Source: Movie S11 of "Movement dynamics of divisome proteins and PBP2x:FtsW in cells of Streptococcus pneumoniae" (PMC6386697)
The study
The authors tag cell division and cell wall (peptidoglycan) synthesis proteins in live, unencapsulated pneumococcus, an ovoid bacterium, and film them to compare how each is positioned and moves during division.

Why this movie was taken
It is one of a series of movies, one per protein, of proteins involved in peptidoglycan synthesis. From the file number and the order in the text, the protein here should be GpsB, a regulator that distributes septal and peripheral peptidoglycan synthesis, probably as a GpsB-sfGFP fusion; the caption available does not confirm this. Live cells on an agarose pad were filmed by TIRF microscopy, which lights only a slice about 100 to 150 nm deep. Single greyscale panel: brighter means more tagged protein; cell outlines are not shown. No drug treatment is mentioned. The printed clock runs from 0 to 180 s, about 1 s per frame (181 frames). A scale bar is drawn but its length is not stated in the material available.

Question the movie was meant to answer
Where is this protein in the cells, and does its signal move or fluctuate over three minutes?

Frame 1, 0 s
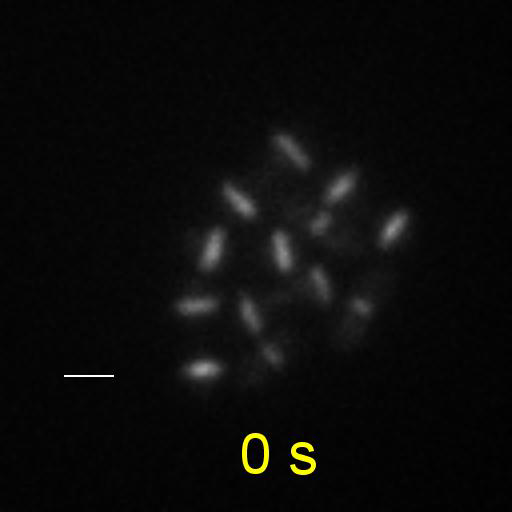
These cells are dividing pneumococci, ovoid bacteria that build almost all their new wall at midcell. FtsZ filaments treadmill there, growing at one end and shrinking at the other, and organise a ring of division proteins. Within that zone, septal synthesis closes the cell across the middle while peripheral synthesis elongates it. GpsB, probably the tagged protein here, is a small membrane-associated scaffold that is thought to bind synthesis enzymes and help balance the two modes. In pneumococcus, earlier work showed that the septal enzymes FtsW and PBP2x travel around the ring, driven by wall synthesis. This movie asks whether the regulator also travels, exchanges or stays in place.

At the start, the protein is already gathered into about a dozen compact bands, with little signal elsewhere, so most of the visible pool is at division sites. Each band is probably the pad-facing arc of a midcell ring, since TIRF lights only the membrane nearest the glass; without outlines, its position in the cell is inferred. Most bands are long and fairly continuous, as expected for wide rings. Three are short and dim, and could be constricting septa, newly assembling sites or rings tilted out of the lit slice. One frame cannot separate these or reveal motion.

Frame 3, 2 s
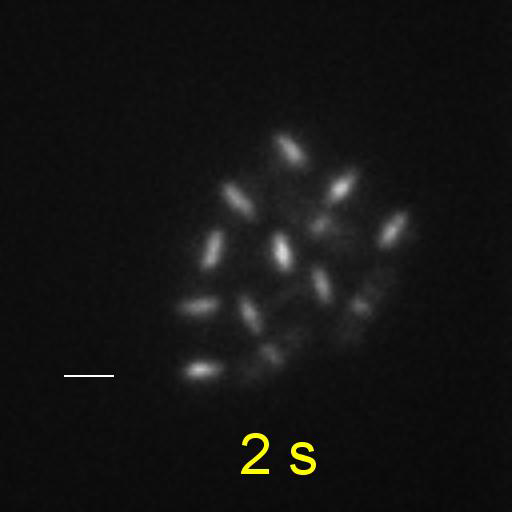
The division sites hold their protein in place over these two seconds: every band keeps its position and orientation, and no patch leaves one or travels along it. That fits a scaffold held at midcell by its partners, but the test is still weak. In earlier work FtsZ filaments moved at about 30 nm/s and the septal enzymes more slowly (PMC12214887), so even steady travel would cover well under the optical blur here.

The strong sites together brighten by about a fifth and the empty background rises too, so most of this brightening is probably optical and does not show recruitment. The band near the centre of the cluster and one at its edge gain more than the rest, mainly in the middle. Molecules may be binding there or diffusing along the membrane, but photon noise or a small shift in the lit slice could do the same. Faint signal also shows around the short, dim bands, perhaps an unbound pool in those cell bodies; the shared rise means it is not evidence of release from the rings.

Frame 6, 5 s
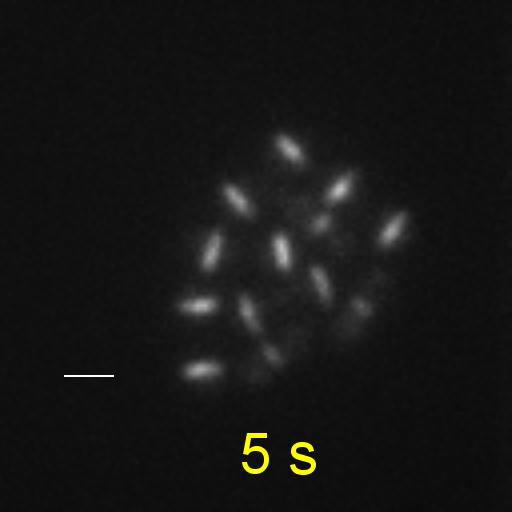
The division sites keep their protein in place while its brightness within each site flickers. Every band holds its position and orientation through 5 s, and no patch can be followed along one. The brighter middle noted at 2 s in the band near the centre of the cluster has partly evened out, whereas the one at the cluster's edge is still brightest in its middle, so only the first change is reversing. A scaffold whose molecules bind and leave while the total stays roughly steady would look like this, but so would photon noise, and these frames cannot separate them.

The faint signal beside the short, dim bands also changes from second to second: a weak patch shows in one half of the outer weakly labelled cell at 4 s and has nearly gone at 5 s. It may be unbound protein diffusing along the membrane, though it is close to the noise. The dim bands themselves persist, so they are probably real, weakly visible division sites.

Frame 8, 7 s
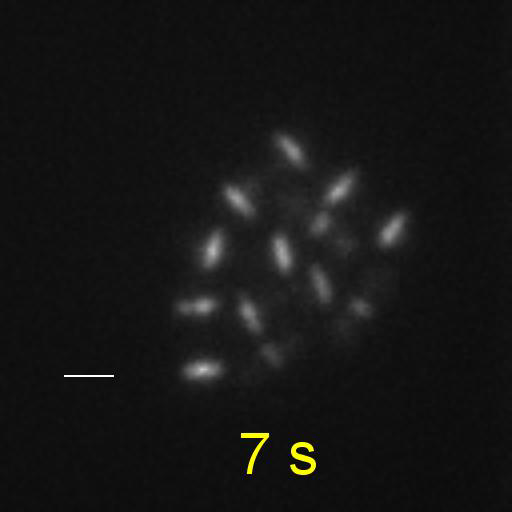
One division site at the edge of the cluster now holds its protein unevenly, while the set of sites stays fixed. Its band was nearly continuous at 5 s, had dimmed toward its outer end by 6 s, and at 7 s shows a brighter inner part and a weaker outer part with a shallow gap between them; the outer part has lost about a quarter of its signal in two seconds. Because the dip forms so fast and no patch is seen sliding away, local loss or rearrangement of molecules fits better than a cluster carried around the ring at tens of nanometres per second. Noise or a slight tilt could also contribute, and only later frames can show whether the gap lasts.

The strong sites as a group are only slightly dimmer than at 5 s, and the next site along the edge does not dim, so a shared change in illumination does not explain the whole drop. The short band nearby fades but remains visible, which is within the flicker seen earlier and is not evidence of disassembly.

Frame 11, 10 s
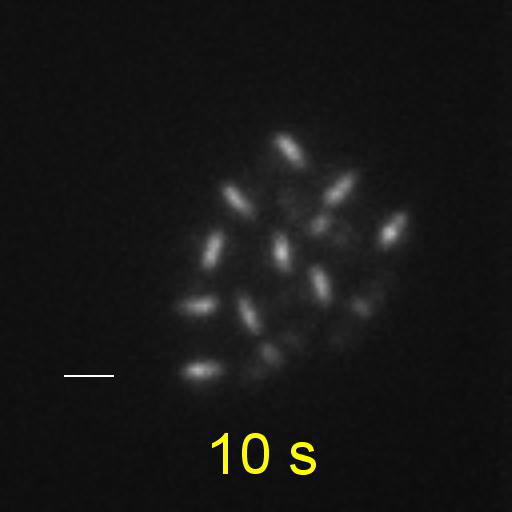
The division site that showed a gap at 7 s has filled in again. Its outer part recovers over 8 to 9 s, and by 10 s the band is nearly continuous, so the gap was a brief fluctuation and not lasting loss or bleaching. The site next to it, along the cluster's edge, shortens to a compact bright centre at 9 s and lengthens again by 10 s. Fast binding and release around a fixed scaffold could cause this, but noise could too, and no patch travels along either band.

The faint signal now says more about the cells. Weak, changing haze lies on both sides of each of the three short, dim bands, roughly perpendicular to the band, where the two halves of a dividing cell should be. This supports a midcell position for those bands and suggests that these cells keep more of their protein unbound or loosely on the membrane, perhaps because their rings are just assembling or nearly closed.

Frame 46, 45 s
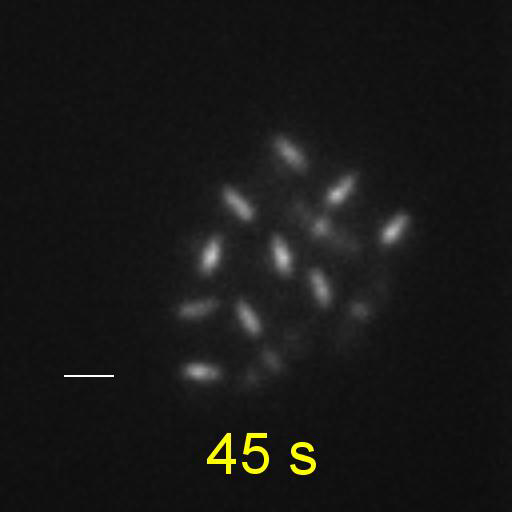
The division sites still hold their protein 35 s later: every band, including the three dim ones, persists at its site with nearly the same length. Most of the displacement is shared by the whole cluster, so it is drift, but the two lower edge bands have also turned by about 9° in opposite directions. These cells are therefore rotating slightly, perhaps pushed by neighbours or settling on the pad.

At the FtsZ speed from earlier work, about 30 nm/s, a patch would cover roughly a micrometre in this time, longer than a band if the scale bar is 1 µm. Yet from 35 to 45 s brightness rises and falls in place and no patch can be followed along a band. This argues against a few large clusters circling the ring, but many small ones moving both ways would blur together.

One of the turning bands stays dimmer from 35 s onward than at 10 s, while its neighbours stay bright. Local loss or a ring tilting out of the lit slice could explain this better than uniform bleaching.

Haze flanks the dim band near the centre as a line crossing it, strengthening the midcell reading and suggesting a mobile pool along that cell's membrane.

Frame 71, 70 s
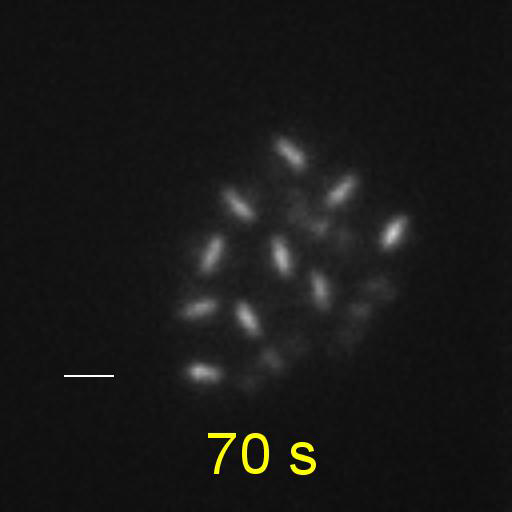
The strong division sites keep their protein through 70 s, and I can follow no patch along any of them. The two lower edge bands go on turning in opposite directions, now by a little over 10° each, while bands at the other end of the cluster hardly turn. The edge band that was dimmer at 45 s is brighter again from about 64 s onward, so lasting loss from that site is unlikely. Rebinding could explain this, as could a change in tilt as the cell turns.

The three weakly labelled cells show the mobile pool more clearly. Haze extends along both halves of each cell and changes from second to second, for example nearly vanishing around one dim band at 62 s and lying on both sides of it at 68 s, while the band between stays put. This is probably protein diffusing along the membrane faster than one frame can resolve.

The outer weakly labelled cell begins to differ. Its central site has lost about a fifth of its signal since the start, while the strong sites together are almost unchanged, and a weak patch now recurs in one half, for example at 56 and 70 s. It could be an early docking site away from the old one, but it is still close to the haze.

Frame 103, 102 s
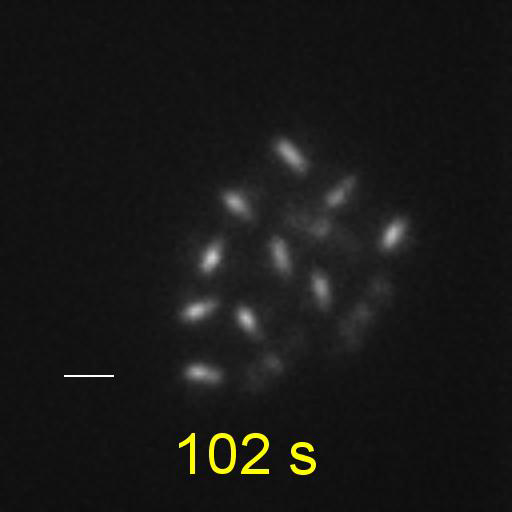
The strong division sites still hold their protein at 102 s. The site beside the upper weakly labelled cell is dimmer and more uneven than at 70 s in several frames from 93 s onward, twice showing two weak maxima, but it partly recovers between them. Neither maximum can be followed along the band, so binding and release, a slight tilt or noise fits better than a travelling cluster. The band near the centre of the cluster has dimmed more steadily, by about a quarter since the start, while the strong sites together have barely changed, so uniform bleaching does not explain it. The two lower edge bands have now turned by roughly 15° in opposite directions.

In the weakly labelled cell at the cluster's outer side, protein forms a diffuse streak at 94 s, then two distinct sites at 96 s: the central spot and, in one half, a short bar lying across the streak. Streak and spots alternate after that. The recurring patch noted by 70 s is therefore probably becoming a docking site, with signal there well above its starting level. The lower weak cell has a spot recurring at nearly the same place, suggesting a weak fixed site fed by mobile protein.

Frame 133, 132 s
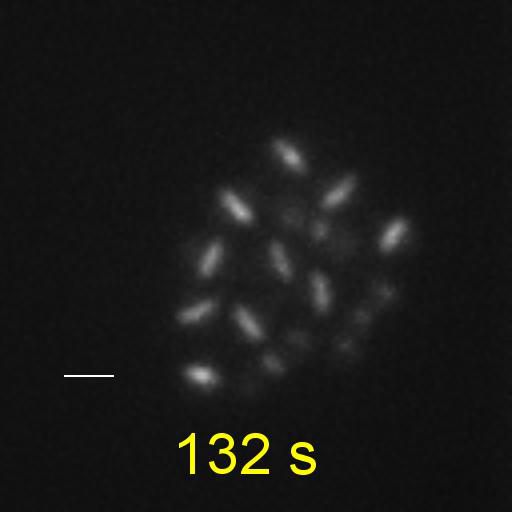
The division sites keep much of their protein through 132 s, and I can follow no patch along any strong band. The site beside the upper weakly labelled cell, dim and uneven around 102 s, is brighter and more continuous from about 120 s onward, so that change was reversible; rebinding or a small change in tilt could explain it. The band near the centre of the cluster does not recover. It has lost about a third of its signal since the start, against about a tenth for the strong sites together, so its protein is leaving or its ring is turning out of the lit slice.

In the outer weak cell, protein is often a streak, resolving at 132 s into three spots along its length: the old central site and one in each half. The patch that formed a bar at 96 s is now about twice as bright as at the start, while the centre has faded by nearly a third, so chance clustering of diffusing molecules is less likely. This is the pattern expected if the cell is equipping its daughters' equators, though it is still faint.

In the upper weak cell, signal has also risen in one half. In the lower one, the spot recurs in place, often as a short bar across the haze, with no comparable change around it.

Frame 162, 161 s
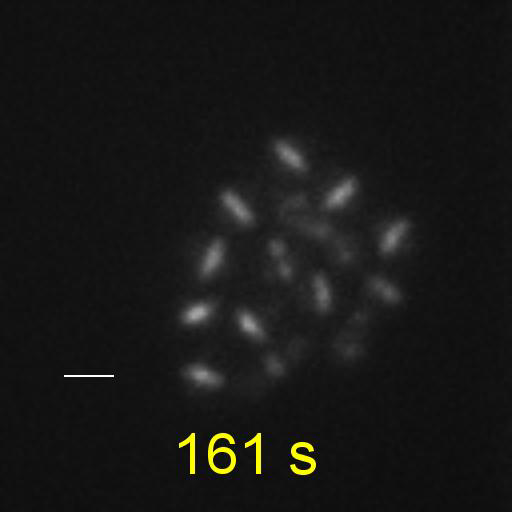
The outer weakly labelled cell has now built a clear site in one half. Where the streak ended in a faint spot at 132 s, the protein forms a short bar lying almost exactly across the cell's axis, visible in most frames from about 139 s and persistent through 161 s. Its signal has risen steeply, to more than three times its starting level, while the central site keeps falling. The rise happens at one place, without protein sliding outward as a band, so local capture fits best. A broader patch is also forming in the other half, later and weaker. A ring assembling at each daughter's equator would explain both, although a ring tilting into the lit slice could help.

The band near the centre of the cluster goes on losing signal: it is faint at 158 s, looks more continuous at 160 s and splits into two maxima at 161 s. It is now little more than half as bright as at the start, so its gaps probably reflect a sparsely filled or tilting ring, where noise and exchange of few molecules show most. The site beside the upper weak cell does not show this lasting loss.

In the upper weak cell, protein alternates between a central spot and a streak, consistent with weak docking.

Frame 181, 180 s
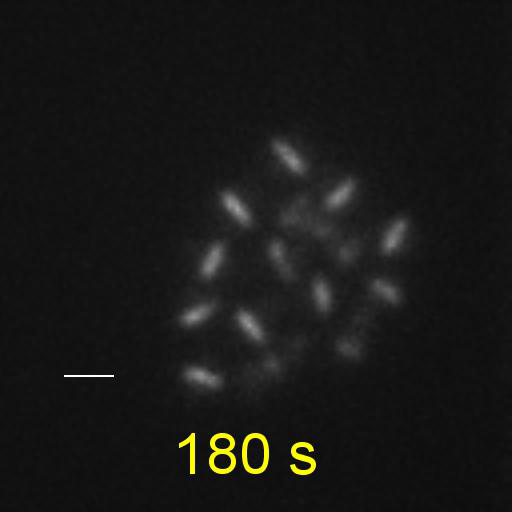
The strong division sites are still present at 180 s, and no patch can be followed along one. Most keep their protein: together they have lost about a sixth of their signal, which bleaching could explain. The band near the centre of the cluster has lost about two fifths. It is split at 161 and 171 s and brightens a little at 175 to 179 s, but one end stays weak. The lower edge bands have turned by more than 20° in opposite directions since the start, so the cells themselves have moved.

The outer weak cell ends with a crosswise bar in one half, about four times its starting brightness, and a weaker site in the other, which is a short bar at 175 s and a compact patch through 180 s. The old central site is almost lost in the haze. The cell's lit signal has risen overall by about half, so the new sites must also draw on protein from outside the lit slice, or have tilted into it. In the upper weak cell the centre has faded by about a third and both halves have brightened modestly. In the lower one nothing comparable happens.

Over three minutes, the protein behaves like a midcell scaffold that can leave an old site and gather at new ones. Its molecules probably exchange through a mobile pool, though exchange was not measured. Ensemble TIRF cannot exclude movement of single molecules or many small clusters.

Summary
Dividing pneumococci hold the tagged protein, probably GpsB, at their division sites, where a scaffold could help coordinate septal and peripheral wall synthesis. Ten strong bands, probably pad-facing ring arcs, remain from 0 to 180 s. Together they lose about a sixth of their signal, which bleaching could explain. Brightness within them flickers over seconds, and brief gaps (for example at 7 s) refill. One exception, the band near the centre of the cluster, loses about two fifths and ends uneven.

Three weakly labelled cells differ. Each has a short central band at 0 s, with changing haze along both cell halves that suggests a mobile pool. In the outer cell the central site fades to less than half. A crosswise bar in one half rises about fourfold, mostly after 130 s, and a weaker site follows in the other half. The cell is probably finishing division and equipping its daughters' equators. The upper cell may be starting the same change; the lower one shows none.

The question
Largely answered for bulk behaviour. The protein sits in bands, inferred to be midcell because cell outlines are missing. It fluctuates in place: within a band, bright and dim parts lose their pattern within about 5 s. No moving patch stands out along a strong band. A patch moving at FtsZ-like speed (about 30 nm/s, taking the scale bar as 1 µm) and 30% brighter than the rest of the band should have been detectable in all ten, so large, long-lived clusters circling the ring are unlikely. Many small clusters, or single molecules, could still move unseen. The protein does relocate between sites in the outer cell. Noise, tilt and exchange cannot be separated within the bands.

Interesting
1. The outer cell's new sites lie about 1.4 µm apart and brighten where they are, without protein sliding outward as a band. One leads the other. Signal along the cell rises by about half, more than the old site loses, so protein from outside the lit slice or tilting must contribute. In pneumococcus FtsZ and EzrA move from the septum to the daughters' equators (PMC8687745); this protein may follow an established site. Confidence is high in the new sites, moderate in handover, low in what causes the lag. Test: two-colour imaging with FtsZ or MapZ, plus cell outlines, over a whole division.

2. Haze is obvious mainly in the three cells with short central bands. Protein may be released from nearly closed septa before new sites capture it. Confidence is moderate, since strong bands could mask haze elsewhere. Test: single-molecule tracking sorted by division stage, with FRAP for exchange.

3. The two lower edge bands turn by just over 20° in opposite directions, while bands at the other end of the cluster hardly turn, so this is not stage rotation. Growing neighbours may push the cells, or they may settle on the pad. The fading central band turns too, by about 12°, so tilt could explain part of its loss. Confidence is high in the turning, low in its cause. Test: film outlines with and without growth arrest.

